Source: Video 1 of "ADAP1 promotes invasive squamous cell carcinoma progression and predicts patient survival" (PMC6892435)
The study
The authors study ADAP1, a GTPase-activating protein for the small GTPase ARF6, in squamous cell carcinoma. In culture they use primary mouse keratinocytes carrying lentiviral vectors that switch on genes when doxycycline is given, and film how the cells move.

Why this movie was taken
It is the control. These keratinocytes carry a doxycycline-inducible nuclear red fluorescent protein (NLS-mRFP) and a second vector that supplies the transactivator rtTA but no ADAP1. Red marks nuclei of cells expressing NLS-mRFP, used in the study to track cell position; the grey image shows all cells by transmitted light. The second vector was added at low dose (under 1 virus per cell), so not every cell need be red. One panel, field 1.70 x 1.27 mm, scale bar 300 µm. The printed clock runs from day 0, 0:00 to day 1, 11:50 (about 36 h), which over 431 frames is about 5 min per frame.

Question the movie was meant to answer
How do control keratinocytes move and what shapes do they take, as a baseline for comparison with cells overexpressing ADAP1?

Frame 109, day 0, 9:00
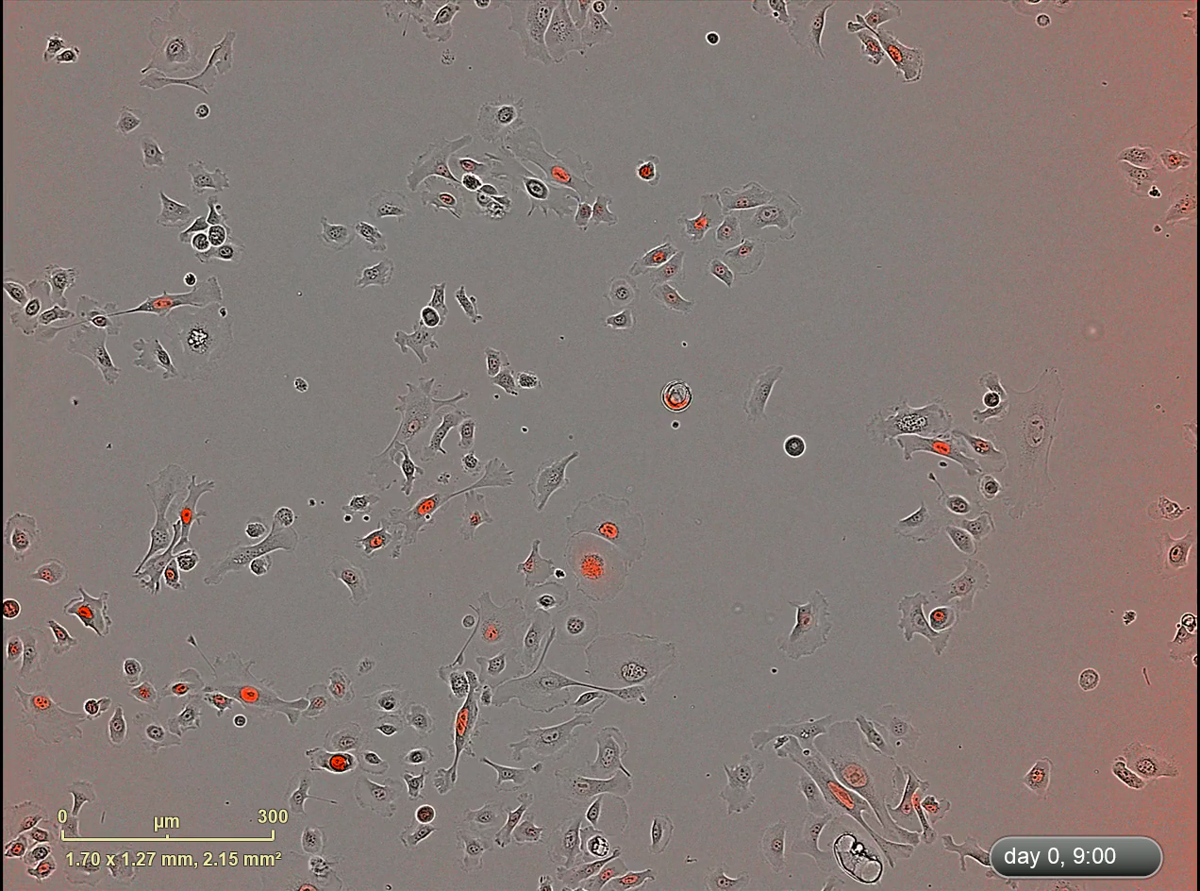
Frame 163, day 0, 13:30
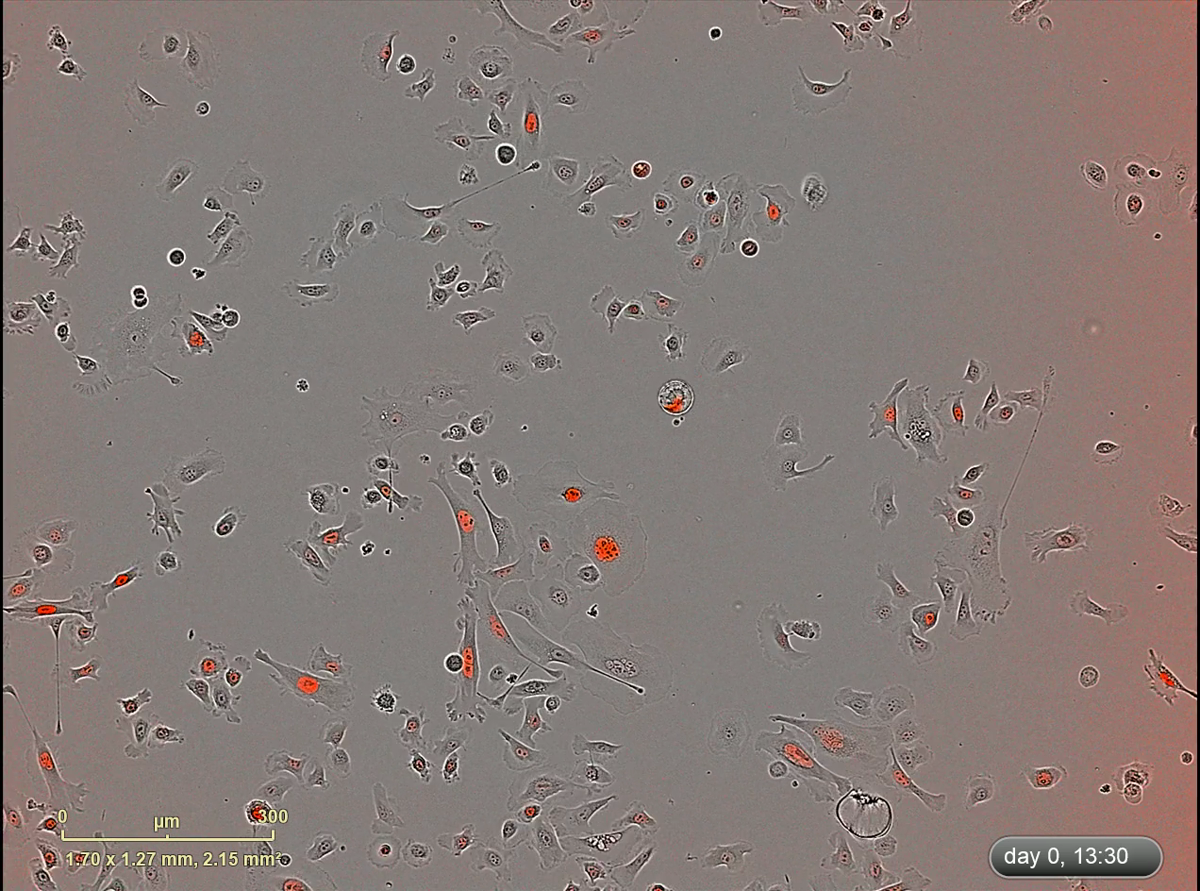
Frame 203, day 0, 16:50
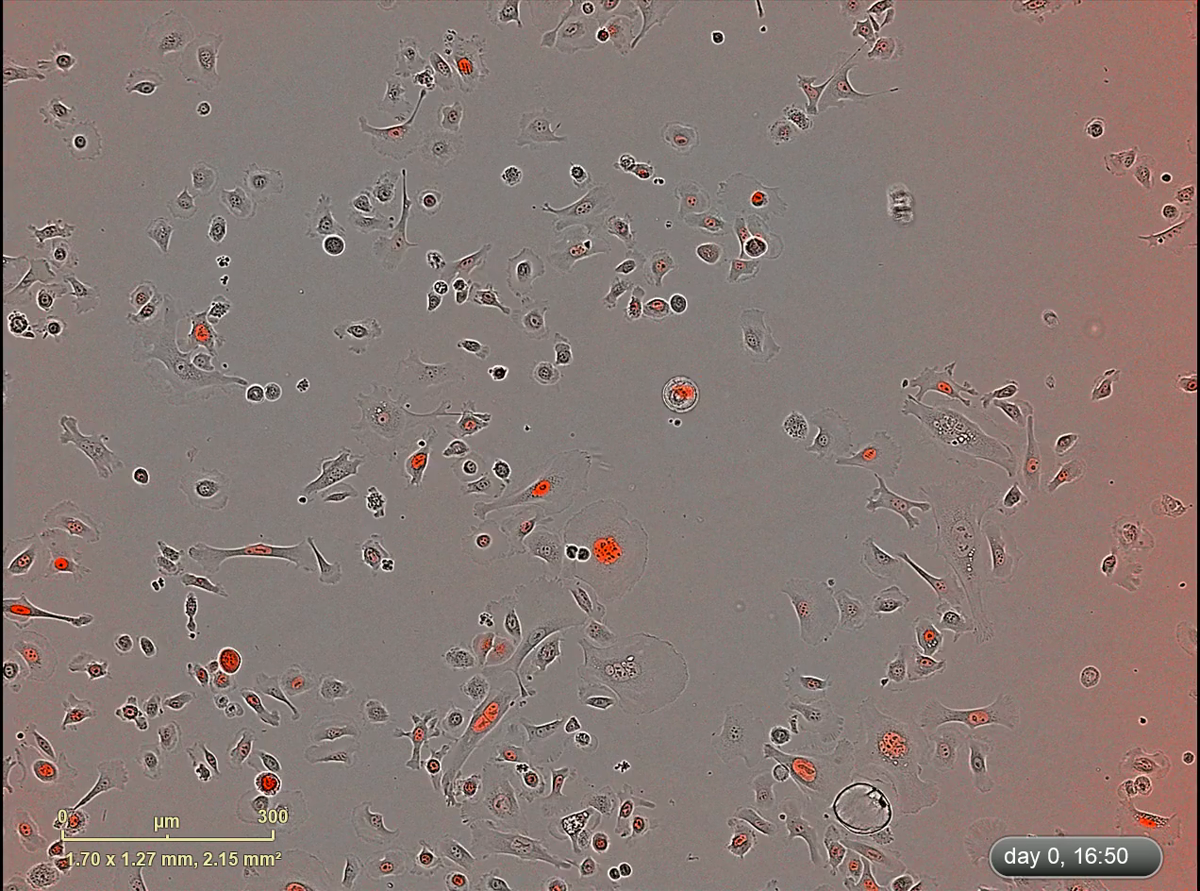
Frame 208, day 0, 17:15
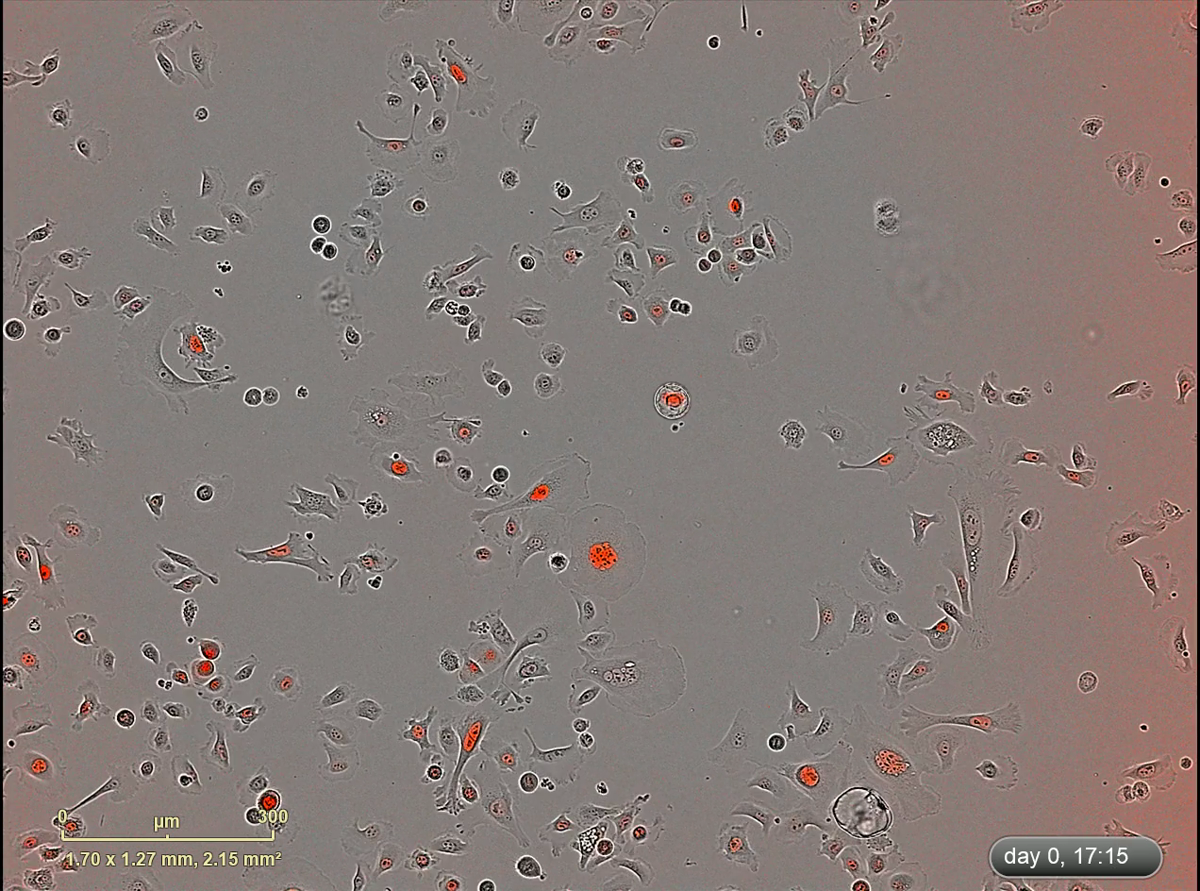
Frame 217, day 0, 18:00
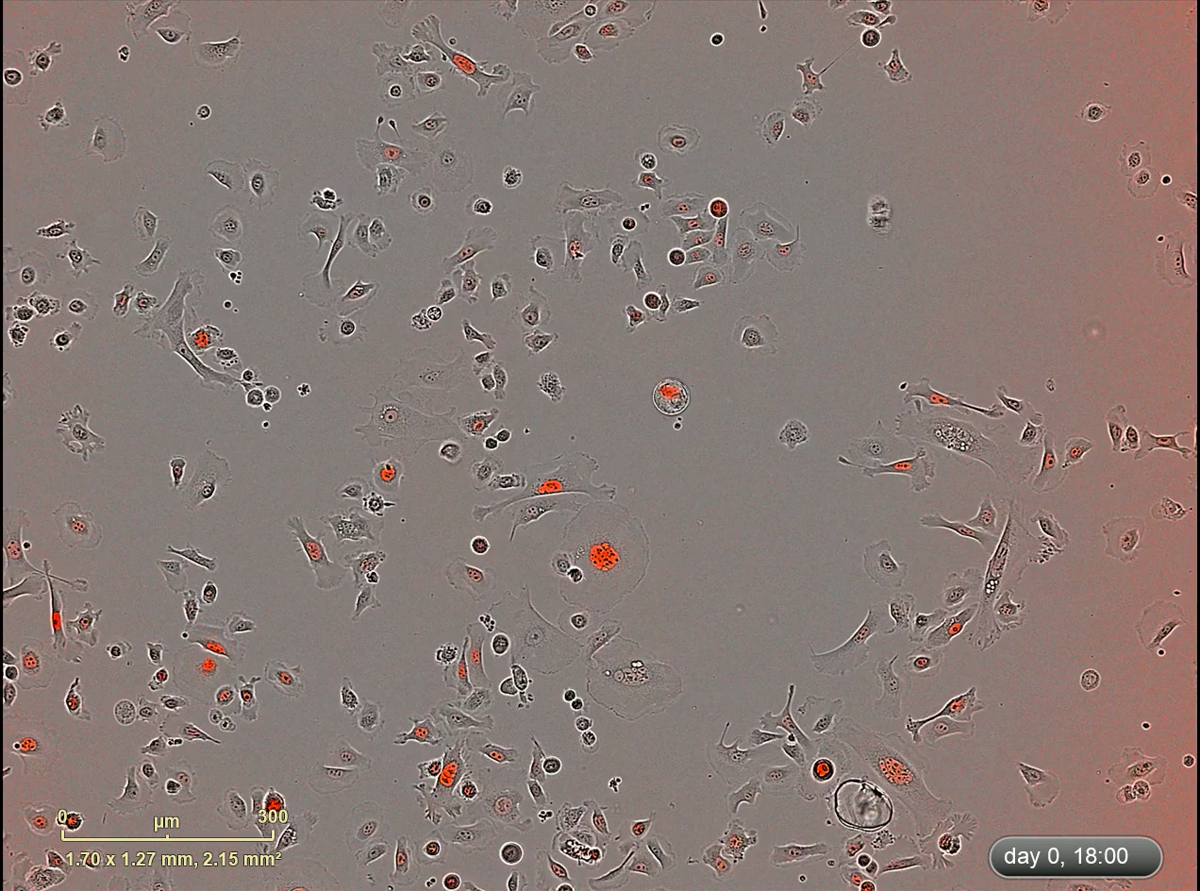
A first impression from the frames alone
The reporter circles inside the round body while a small satellite particle on its rim seems to stay put. Seen: a small dark particle sits just below the rim in most sheets from about 7:10 through the night. Over the same time the NLS-mRFP crescent moves from one side (5:05), to the lower rim (9:10-13:15), inward and upward (15:20-21:30), to the side again (21:45), and to the lower rim (22:30-23:30). If the particle is attached to the shell, the contents turn relative to the shell. That challenges the earlier reading that the whole body turns because it is loosely attached. Inference: a nucleus sliding around a large vacuole, or an inner cell rotating inside a host. The particle could instead be stuck to the dish, in which case whole-body rotation remains possible.

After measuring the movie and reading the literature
The still speck is debris on the dish
In one swollen, rounded skin cell the red crescent-shaped nucleus swings around the rim, but the nearby dark speck taken as proof that the shell stays still lies on the dish beside the cell, so the movie cannot say whether only the nucleus or the whole cell turns.

The body near the centre of this control movie is a swollen, rounded keratinocyte, or a cell-in-cell pair, whose red nuclear reporter forms a crescent at the rim. The first reader saw the crescent circle while a small particle stayed put, and suggested that the contents turn inside a still shell. Everything here rests on one body and one particle.

The tests that would separate a turning nucleus from a turning cell do not decide. Texture of the non-red body was compared between frames. The method recovers most rotations imposed on real frames, but in frames 250-290 texture fits a still body and a co-turning body equally badly (7 of 14 pairs inside, 5 of 14 at the cortex favour co-turning). Four early pairs favour a still body, but not at the longer interval. Membrane-dye stacks are not available.

The turning is seen. The crescent moves from lower left to the bottom by frames 110-160, lies face-on near the centre until about 248, and between 250 and 290 sweeps about 320 degrees counter-clockwise. It is one irregular episode: in frames 84-160 only 38 of 76 steps go that way. The red area is largest when central, so part of the motion is out of the image plane.

The particle does not mark the shell. It is missing from its site in all 82 first frames, present in 248 of 248 frames from 83 to 330, and fixed to the dish within about 0.6 px while the body wanders about 2.5 px. Their steps are almost uncorrelated, and a gap of more than 3.5 px separates it from the rim in 95% of frames 84-300. The gap narrows as the body swells from about 42 to 54 um. Against this, the rim touches it occasionally, and after frame 331 it is displaced, when the swollen body has reached it. The first reader's own refutation condition is met.

Cause is untested. Surface knobs opposite the crescent in five frames suggest whole-cell tumbling, but in other frames they do not lie opposite. In the ADAP1 movie one spread cell, chosen by eye, carries its nuclear cluster about 230 degrees round its vacuole, which makes internal orbiting plausible without proving it.

The paper does not mention such bodies. Crescent nuclei beside large vacuoles or engulfed cells are known. I found no report of the circling in a limited search, and claim nothing new beyond this one case.

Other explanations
(1) Nucleus sliding round a vacuole in a still cell, about 40%. For: one spread V2 cell whose nuclear cluster goes about 230 deg round its vacuole, though turning of that whole cell was not excluded. In the first texture test, frames 130-195, the cortex favoured 'still' (0.26 v -0.06), but red bearing is unreliable there and the test used a biased centre. In the rerun, frames 62-110 at lag 1, texture also favoured 'still' (inner -0.08, CI -0.11 to -0.02; cortex -0.11, CI -0.16 to -0.03) but from only 4 pairs, and the difference vanished at lag 2 (5 pairs).
(2) Red inner cell turning inside a host, about 10%. Against: the red is a peripheral crescent, as for a flattened host nucleus. One or two membranes cannot be resolved.
(3) Particle attached to the shell, about 5%. Against: gap, independent steps, one dish position.
(4) Search-window artefact in the particle track: excluded; the same detector in the same window gave SD about 4 px and almost no response before arrival.
(5) Stage jitter making the crescent turn: excluded; the angle is measured about the body's own centre.

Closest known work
Nearest opened: PMC10669708 (passages): senescent MCF7 cells engulf neighbours, the host nucleus is pressed to a half-moon and a large, apparently empty vacuole persists 12-15 h. Same: crescent nucleus round a vacuole or inner body. Differs: drug-treated cancer cells; no rotation in the passages read. PMC11542918 (opened, passages): giant unilocular vacuole in matrix-detached MCF-10A cells after latrunculin. Same: rounded cell filled by one vacuole. Differs: actin drug; no nuclear circling in the passages read. PMC10907354 (opened, passages): entosis review, crescent host nucleus; no rotation in the passages read. PMC7563411 (not opened, search abstract): entosis, including head and neck squamous carcinoma. What is left as new: nothing established; only one turning crescent in a primary keratinocyte, mechanism unknown. Ten limited searches found no direct report of circling.

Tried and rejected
Ring-kernel body fit locked onto inner rings; threshold masks were padded and pulled towards debris, so those gaps are not used. The first texture test used those biased centres and an ideal-centre control; its mixed results (cortex 250-300: mean 0.21 still v 0.14 co-turning, yet best match within 20 deg of red in 50% v near zero in 31%) are superseded by a check. Automatic knob statistic was contaminated by the dark inner rim. V2 vacuole circle slips at about frames 370-398, so the V2 angle is approximate there. Other vacuolated bodies in V1 were viewed but not measured.

